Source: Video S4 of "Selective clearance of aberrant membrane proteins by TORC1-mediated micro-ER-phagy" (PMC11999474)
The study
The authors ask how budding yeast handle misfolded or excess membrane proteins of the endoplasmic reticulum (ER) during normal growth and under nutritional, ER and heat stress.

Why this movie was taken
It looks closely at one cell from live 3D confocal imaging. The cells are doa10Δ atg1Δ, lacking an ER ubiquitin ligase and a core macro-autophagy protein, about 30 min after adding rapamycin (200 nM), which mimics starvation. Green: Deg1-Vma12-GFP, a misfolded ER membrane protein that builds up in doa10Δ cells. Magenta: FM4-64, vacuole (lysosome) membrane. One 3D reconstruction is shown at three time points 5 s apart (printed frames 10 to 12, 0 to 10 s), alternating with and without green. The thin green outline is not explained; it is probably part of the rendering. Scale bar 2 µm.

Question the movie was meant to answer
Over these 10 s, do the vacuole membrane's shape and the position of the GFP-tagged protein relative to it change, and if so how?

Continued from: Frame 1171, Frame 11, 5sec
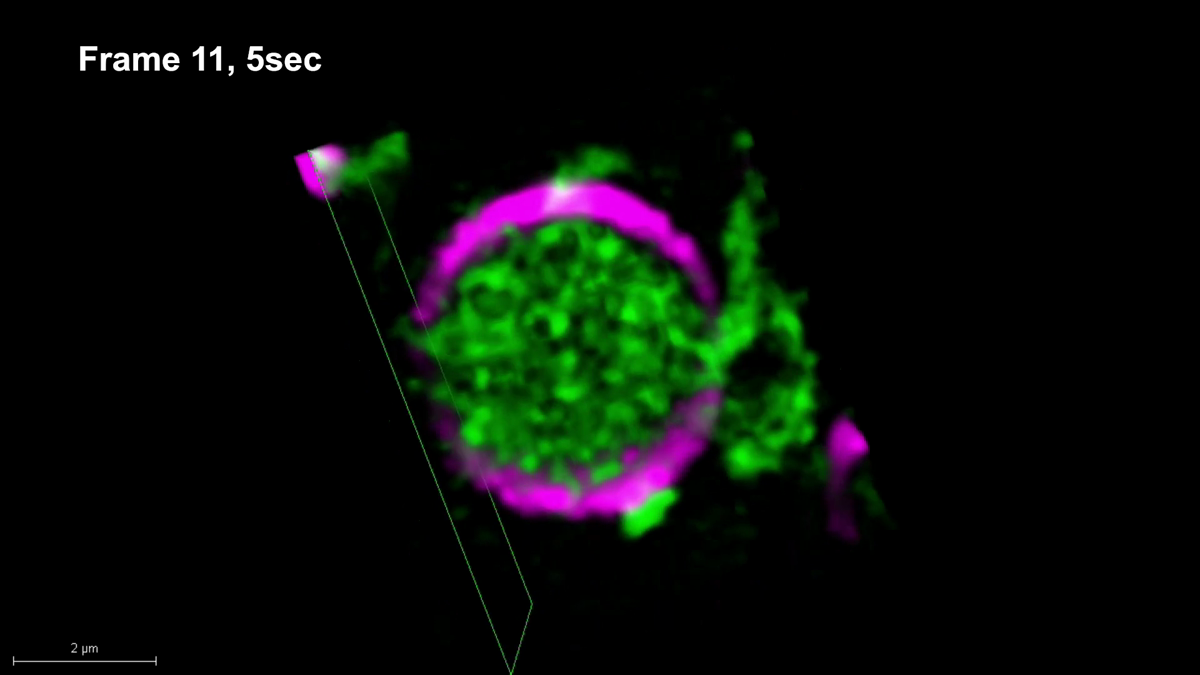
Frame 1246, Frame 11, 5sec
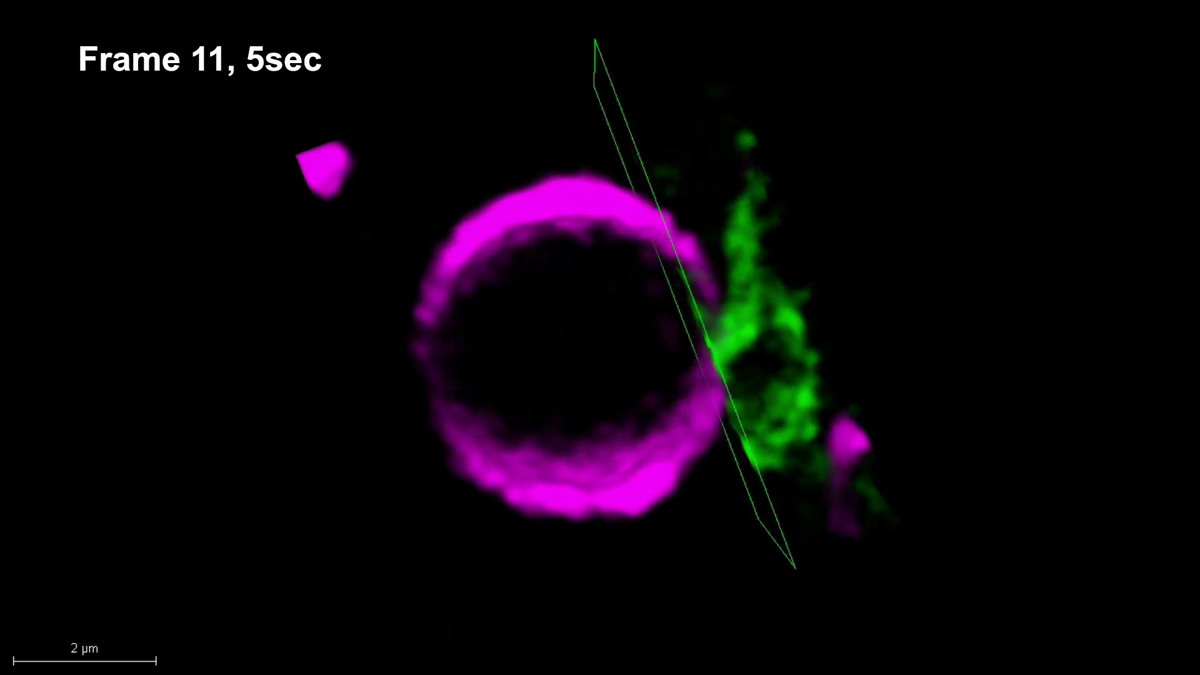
The cell is still at the 5 s instant; cutting away GFP exposes the vacuole membrane and gives little support for ER being drawn inward. Inside the nucleus-facing wall, where the thin GFP strand seemed to continue, the lumen holds only very faint FM4-64 specks and no sleeve. An inward fold deep enough to hold that strand should carry vacuole membrane, so the strand was more likely luminal GFP touching the junction, though a small or weakly stained fold could be missed. The crossing itself is not settled: FM4-64 still looks thin or interrupted there, and GFP remains over it.

On the opposite flank, the FM4-64 specks merge into a broad, layered band, which fits sloping wall better than a shallow fold. The pale spot becomes evenly stained membrane once its GFP is removed, so its pallor was signal overlap, as expected for ER lying against the vacuole.

Under the shifted flank patch, the vacuole membrane is not indented but drawn slightly outward into a corner. At 0 s the outward peak lay under the patch's earlier position, so this small deformation has followed the ER. That fits a tether or adhesion tugging on the membrane, although nothing here reports the force.

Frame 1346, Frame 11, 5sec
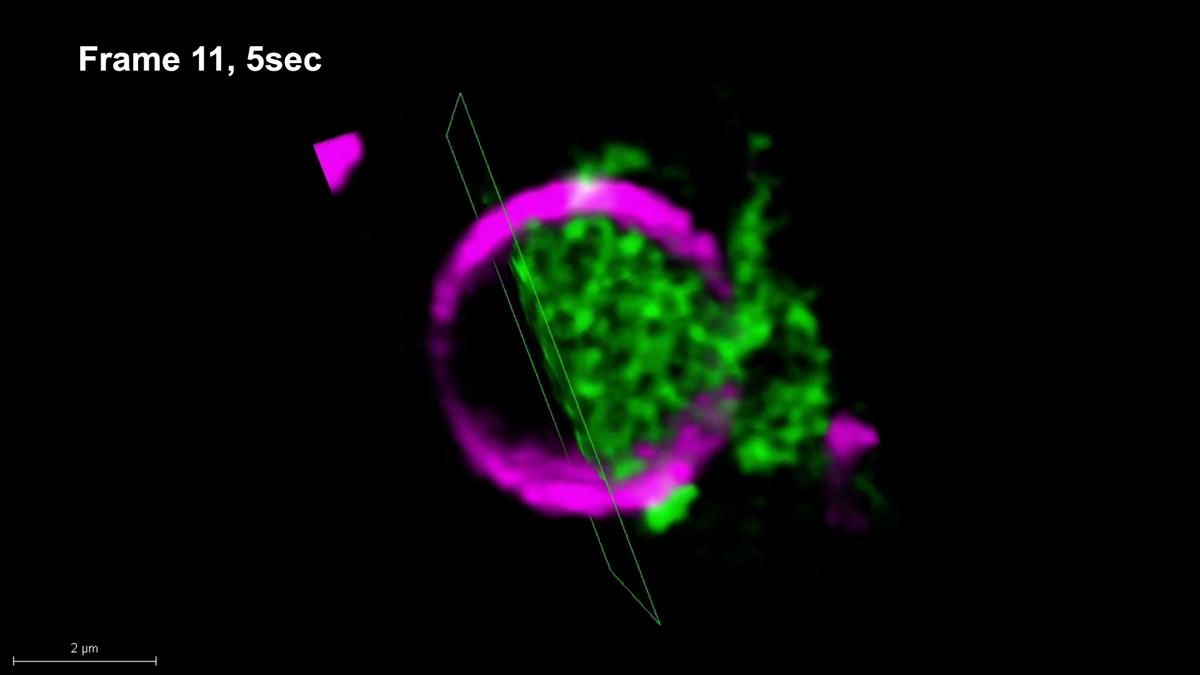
The cell is still at the 5 s instant, but removing GFP from the contact site settles the crossing left open in my last note: the vacuole membrane is intact there and not visibly folded inward. FM4-64 runs as a thin, continuous, smoothly curved wall facing the nucleus, with only a slight corner near the diverging ER strand. The wall fades again as GFP is restored, so the apparent break came from signal overlap. That fits the nuclear envelope lying against the vacuole, as at a nucleus-vacuole junction, rather than ER being drawn in.

A very faint FM4-64 speck remains about half a micrometre inside this wall, but no distinctly brighter GFP body marks it when the channel returns; a tiny internal vesicle is possible, background likelier. Restored luminal GFP is mottled and lacks surrounding vacuole membrane, again consistent with earlier delivery. Both outer ER patches reappear against the vacuole's surface, without clear dents beneath them.

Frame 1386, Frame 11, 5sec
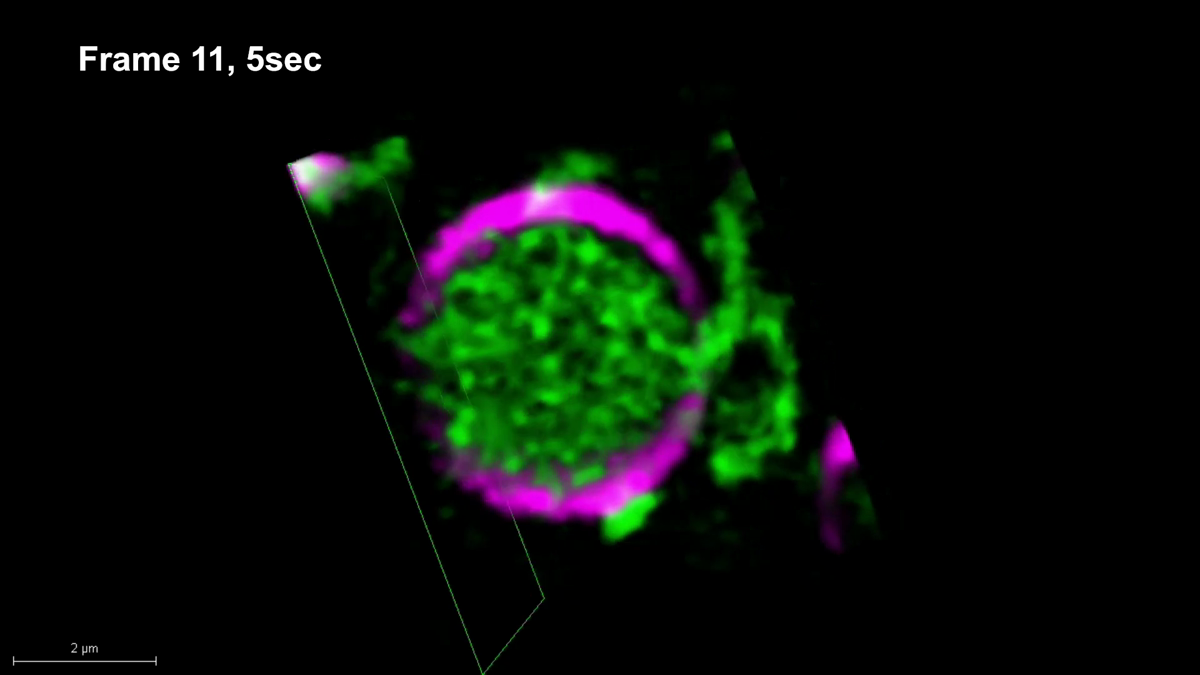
The cell is still at the 5 s instant, so luminal GFP spreads back to the wall opposite the nucleus because its channel is restored, not because protein is delivered. Fully restored, the mottled signal fills the lumen without one dominant body, again fitting dispersed GFP from earlier digestion.

The opposite wall provides a useful control. FM4-64 was thin but continuous there while GFP was hidden, and it fades as GFP returns and the view turns. Apparent gaps therefore arise away from the nucleus too, so my earlier use of pallor as support for a nucleus-vacuole junction was too strong. The better evidence is the probable nuclear envelope itself, now a ring around a dark interior and pressed against the vacuole, with the ER strand diverging beside it.

Both outer ER patches still touch the vacuole's surface without visible indentation. Small GFP spots persist among the FM4-64 specks on the wall's inner edge near one patch, but sloping membrane beside luminal GFP would look the same.

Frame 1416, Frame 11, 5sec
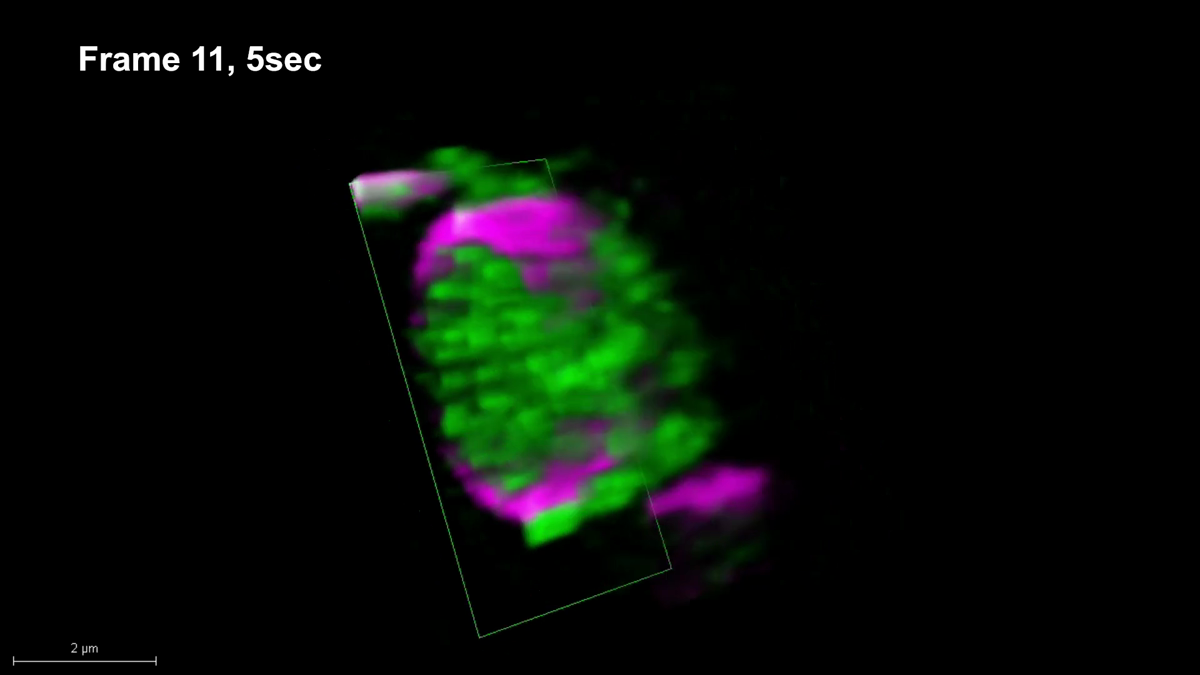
The cell is still at the 5 s instant, so the vacuole has not flattened and the nuclear envelope has not collapsed onto it; both are only being turned edge-on.

The turn helps with the GFP strand that seemed to run inward from the nuclear junction. It thickens as the view tilts, then becomes one of many roughly parallel luminal streaks along the depth direction. An ER tubule drawn into the vacuole should stay distinct from these, so luminal GFP stretched by axial blur remains the better explanation, although this overlapping view cannot exclude a small fold.

The ER patch opposite the pale spot lengthens into a strip outside the vacuole wall, as it did at 0 s. It is probably a sheet or tubule lying along the vacuole, its length exaggerated by blur. The form recurs but the place does not: the patch has shifted by about 0.85 µm along the membrane since 0 s, so the contact looks mobile rather than fixed. The wall beside it shows no clear dent, and contact without visible uptake still fits best.

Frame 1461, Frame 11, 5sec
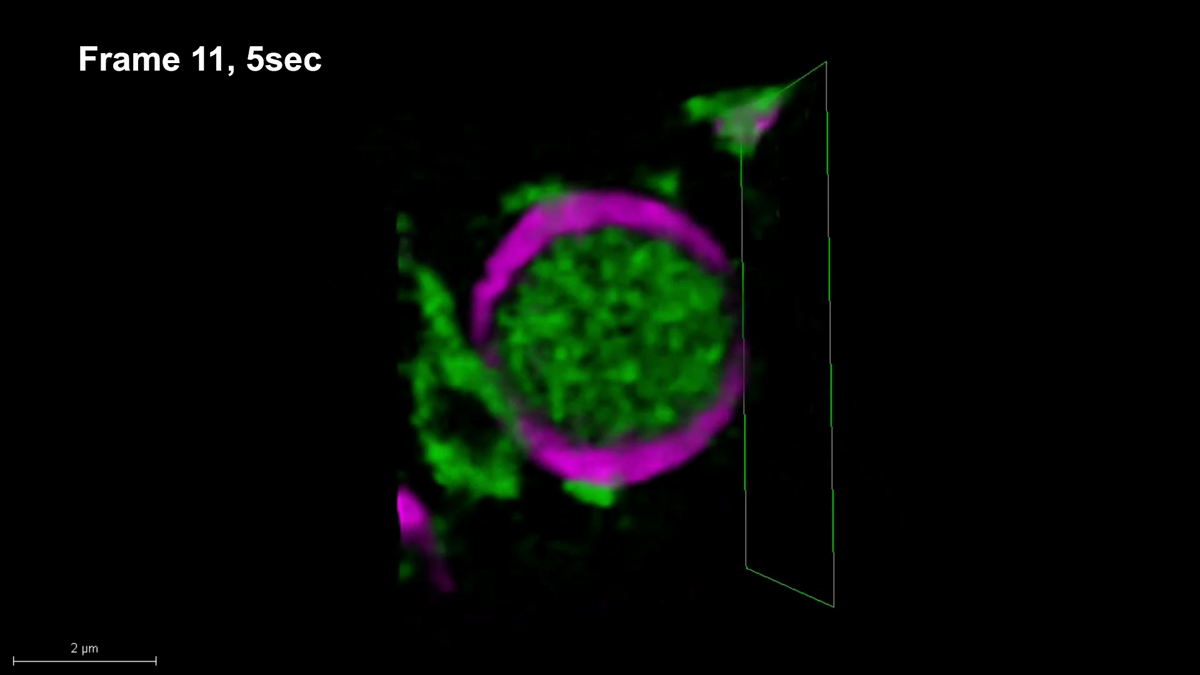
The cell is still at its 5 s instant. Turned face-on, it shows no ER entering the vacuole. The arm of Deg1-Vma12-GFP that seemed to cross from the nuclear junction is no longer distinct. The brightest signal nearby belongs to the probable nuclear envelope and its diverging strand, both outside, while a thin, faint FM4-64 line and a darker margin largely separate them from the luminal GFP. That again favours blur over an inward fold.

The lumen's long edge-on streaks become fine grains of similar brightness, as expected for dispersed GFP made uneven by noise and depth blur. In places a narrow dark rim separates this signal from the vacuole wall. The GFP therefore lies mainly in the lumen, with no obvious rim in the vacuole membrane, which fits freed GFP rather than intact membrane protein, although FM4-64 could mask a weak rim.

The wall is slightly uneven above the junction, but no ER fills these small steps. Both outer patches still touch it without denting it.

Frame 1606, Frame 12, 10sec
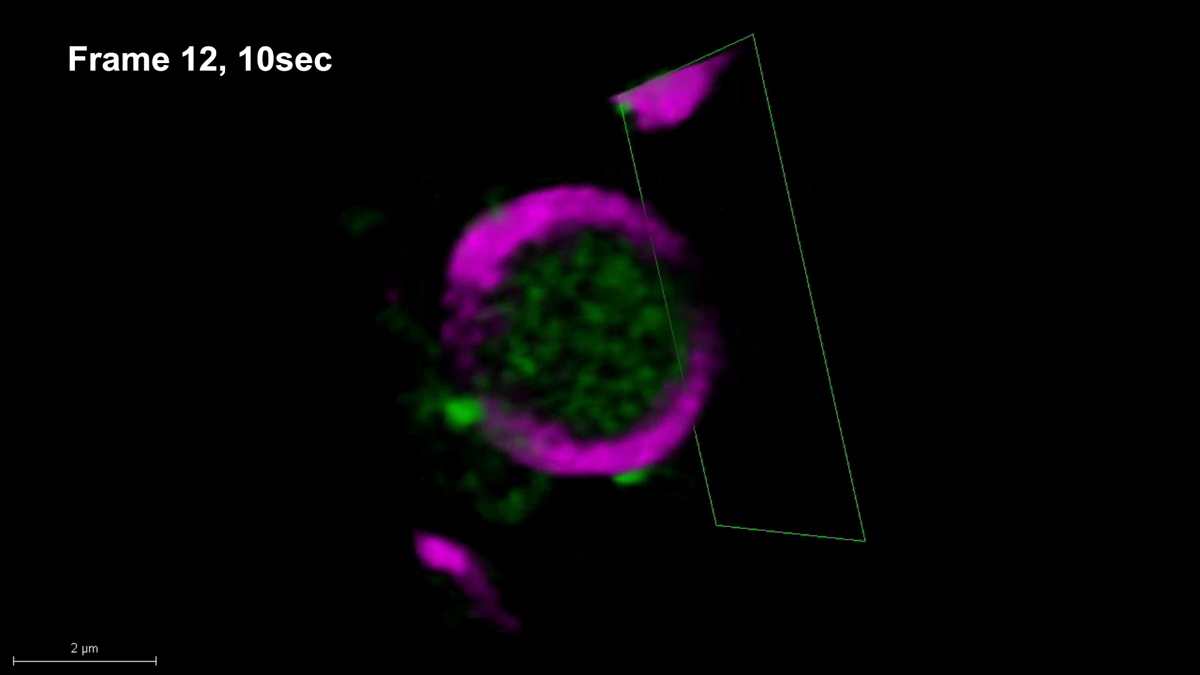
By 10 s the vacuole is still round and shows no clear uptake of ER, but the ER beside it has lost signal unevenly. The probable nuclear envelope has dropped to about a third of its 5 s level and the strand has nearly vanished, whereas the junction and flank spots stay almost as bright at their peaks as at 0 s. The lumen dims too, from its 5 s peak to about 70% of its 0 s level. The nuclear envelope was about twice as bright as the lumen at 0 s and is now no brighter, which a simple display change cannot produce. Bleaching should also have dimmed the compact spots. ER moving out of the thin imaged volume or rearranging would fit; export into the vacuole is not shown, since the lumen did not brighten.

One compact GFP spot remains where the nuclear envelope meets the vacuole, close to the bright patch seen at 0 s. It stays outside, abutting the membrane, so it is probably locally dense ER protein or stacked ER held at the contact. The flank patch has slid most of the way back toward its 0 s position.

The best new candidate lies just beyond the junction spot. Tilting turns the thin nucleus-facing FM4-64 wall into lacy, loop-like membrane reaching about half a micrometre inward, with a faint streak of GFP overlap. Small folds or vesicles are possible, but face-on the wall is smooth and thin, so obliquely seen, weakly stained membrane remains likelier. The GFP-free view should test this.

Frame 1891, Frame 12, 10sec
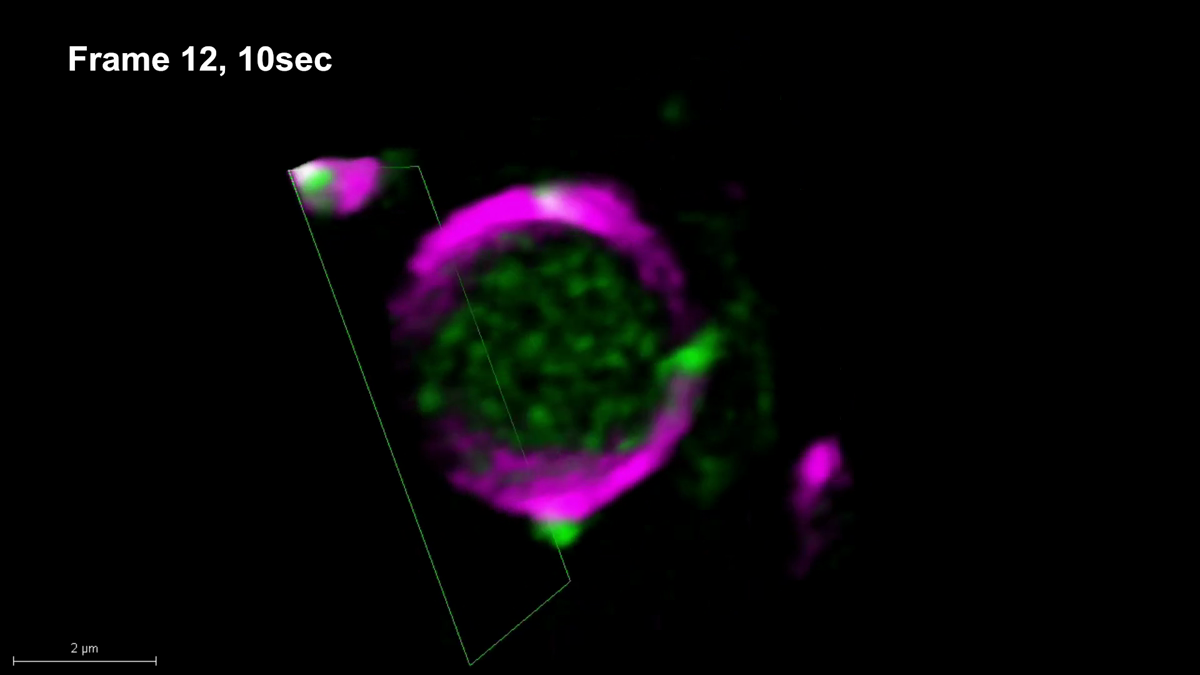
The cell is still at its 10 s instant, so luminal GFP vanishes and returns because its channel is cut away and restored. With GFP hidden, the lacy membrane inside the nucleus-facing wall remains faint, patchy FM4-64 with no clear sleeve or closed loop, so sloping, weakly stained wall remains likelier than folds.

From the far side, the compact Deg1-Vma12-GFP body at the nuclear junction seems to bridge the vacuole wall, its tapered inner end touching the luminal signal. This is the same corner where GFP seemed to cross at 5 s, so it remains the best candidate entry site. FM4-64 is faint and patchy along this part of the wall, and bright GFP masks what stain there is, so the apparent break is not evidence of an opening. The body lay outside face-on and lengthens through the depth edge-on, as at 0 s. A persistent ER contact therefore fits better than entry, though a small fold remains possible.

The ER patch on the vacuole's flank also stays outside. The wall beneath it again bows slightly outward, as it did under the patch at 0 and 5 s, opposite to what engulfment requires. The pale spot returns in the opposite wall, consistent with lasting ER contact there.

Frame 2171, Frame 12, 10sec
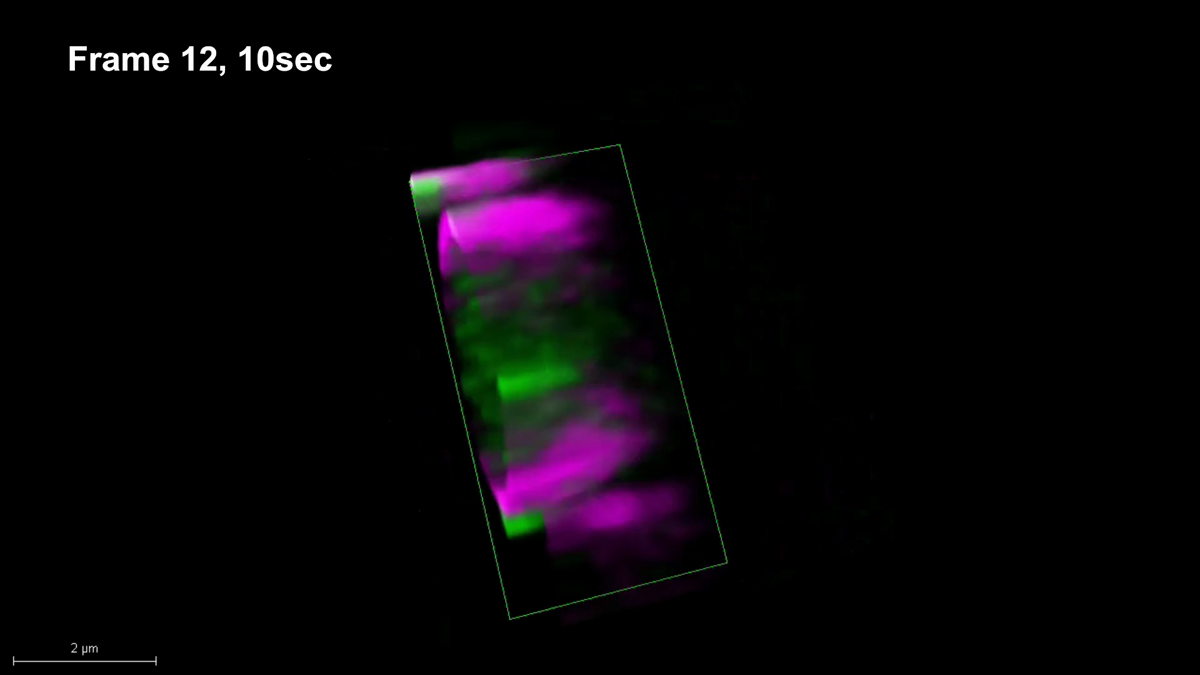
The cell is still at its 10 s instant, and with GFP cut back past the nuclear junction, the vacuole membrane there shows no sign of taking in ER. FM4-64 forms a thin, smooth, continuous wall beneath the compact Deg1-Vma12-GFP body, so the apparent break came from overlapping signals. The lacy loops merge into a solid sloping band without an inward sleeve, making folds or vesicles there unlikely. FM4-64 is weakest on the opposite wall, where no ER patch lies, so faint staining alone does not mark uptake.

Restored GFP puts the compact body outside the wall again. Edge-on, it becomes a bar about 1 µm long that only projects over the lumen; blur probably lengthens it, and its squared-off end suggests it meets the edge of the imaged volume.

The outward peak of vacuole membrane under the flank ER patch, again a little over 0.1 µm high, persists without GFP. It has now matched the patch at all three time points, including when the patch shifted at 5 s and came back. That fits a mobile ER contact that locally deforms the vacuole, but not engulfment.

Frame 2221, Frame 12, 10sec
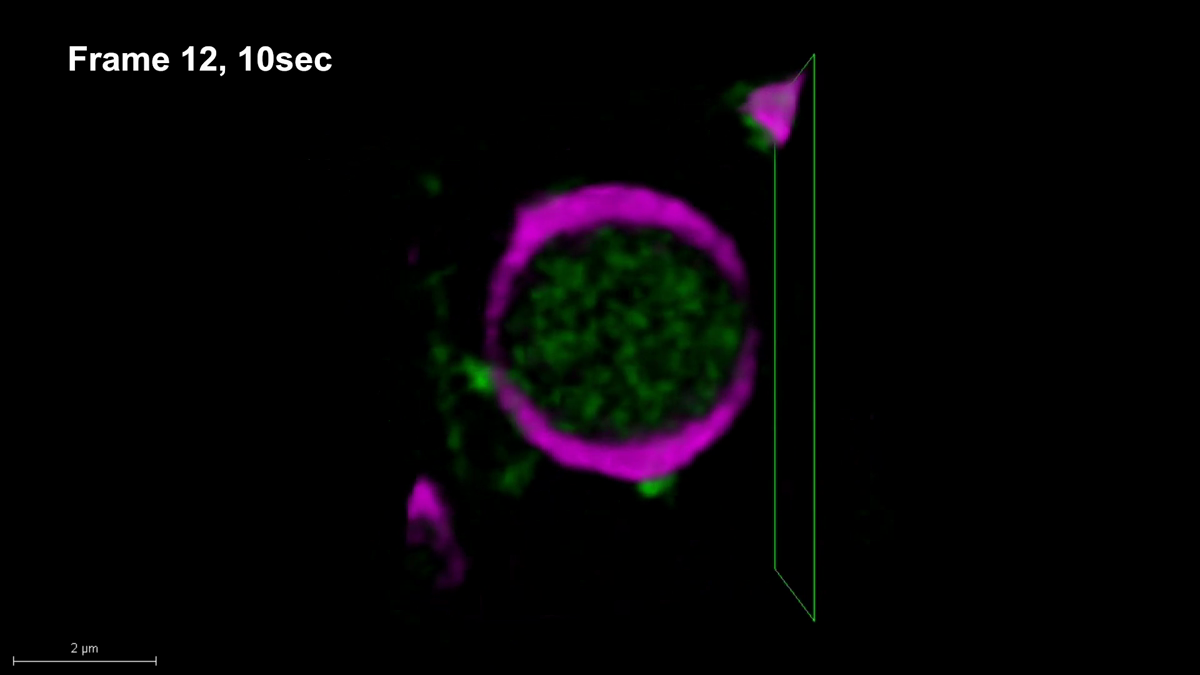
By 10 s, the vacuole has not visibly taken in ER at any site. The cell is still at the same instant, and turning it face-on collapses the bar of Deg1-Vma12-GFP into a spot under half a micrometre wide. The spot sits outside the vacuole, where the probable nuclear envelope, the ER strand and the vacuole membrane meet. Its inner edge overlaps the FM4-64 wall, which pales but curves smoothly past it, fitting a close ER contact. Bright GFP has stayed near this corner since 0 s while the rest of the nuclear envelope and strand faded, so the contact may be stable, although 10 s is too short to rule out slow uptake.

The lacy nucleus-facing membrane resolves again into a thin wall without loops, supporting the sloping-wall explanation. Luminal GFP returns to fine grains, separated in places from the wall by a dark rim, as expected for freed GFP. The flank ER patch stays outside, beneath a slight outward bow.

Much of the luminal GFP was present before 0 s, but delivery need not be long past: relative to the ER, the lumen has gained signal through this clip, continuing the rise in the companion movie of the same cell. Because the ER also faded, that ratio does not prove transfer, and the route is not shown.

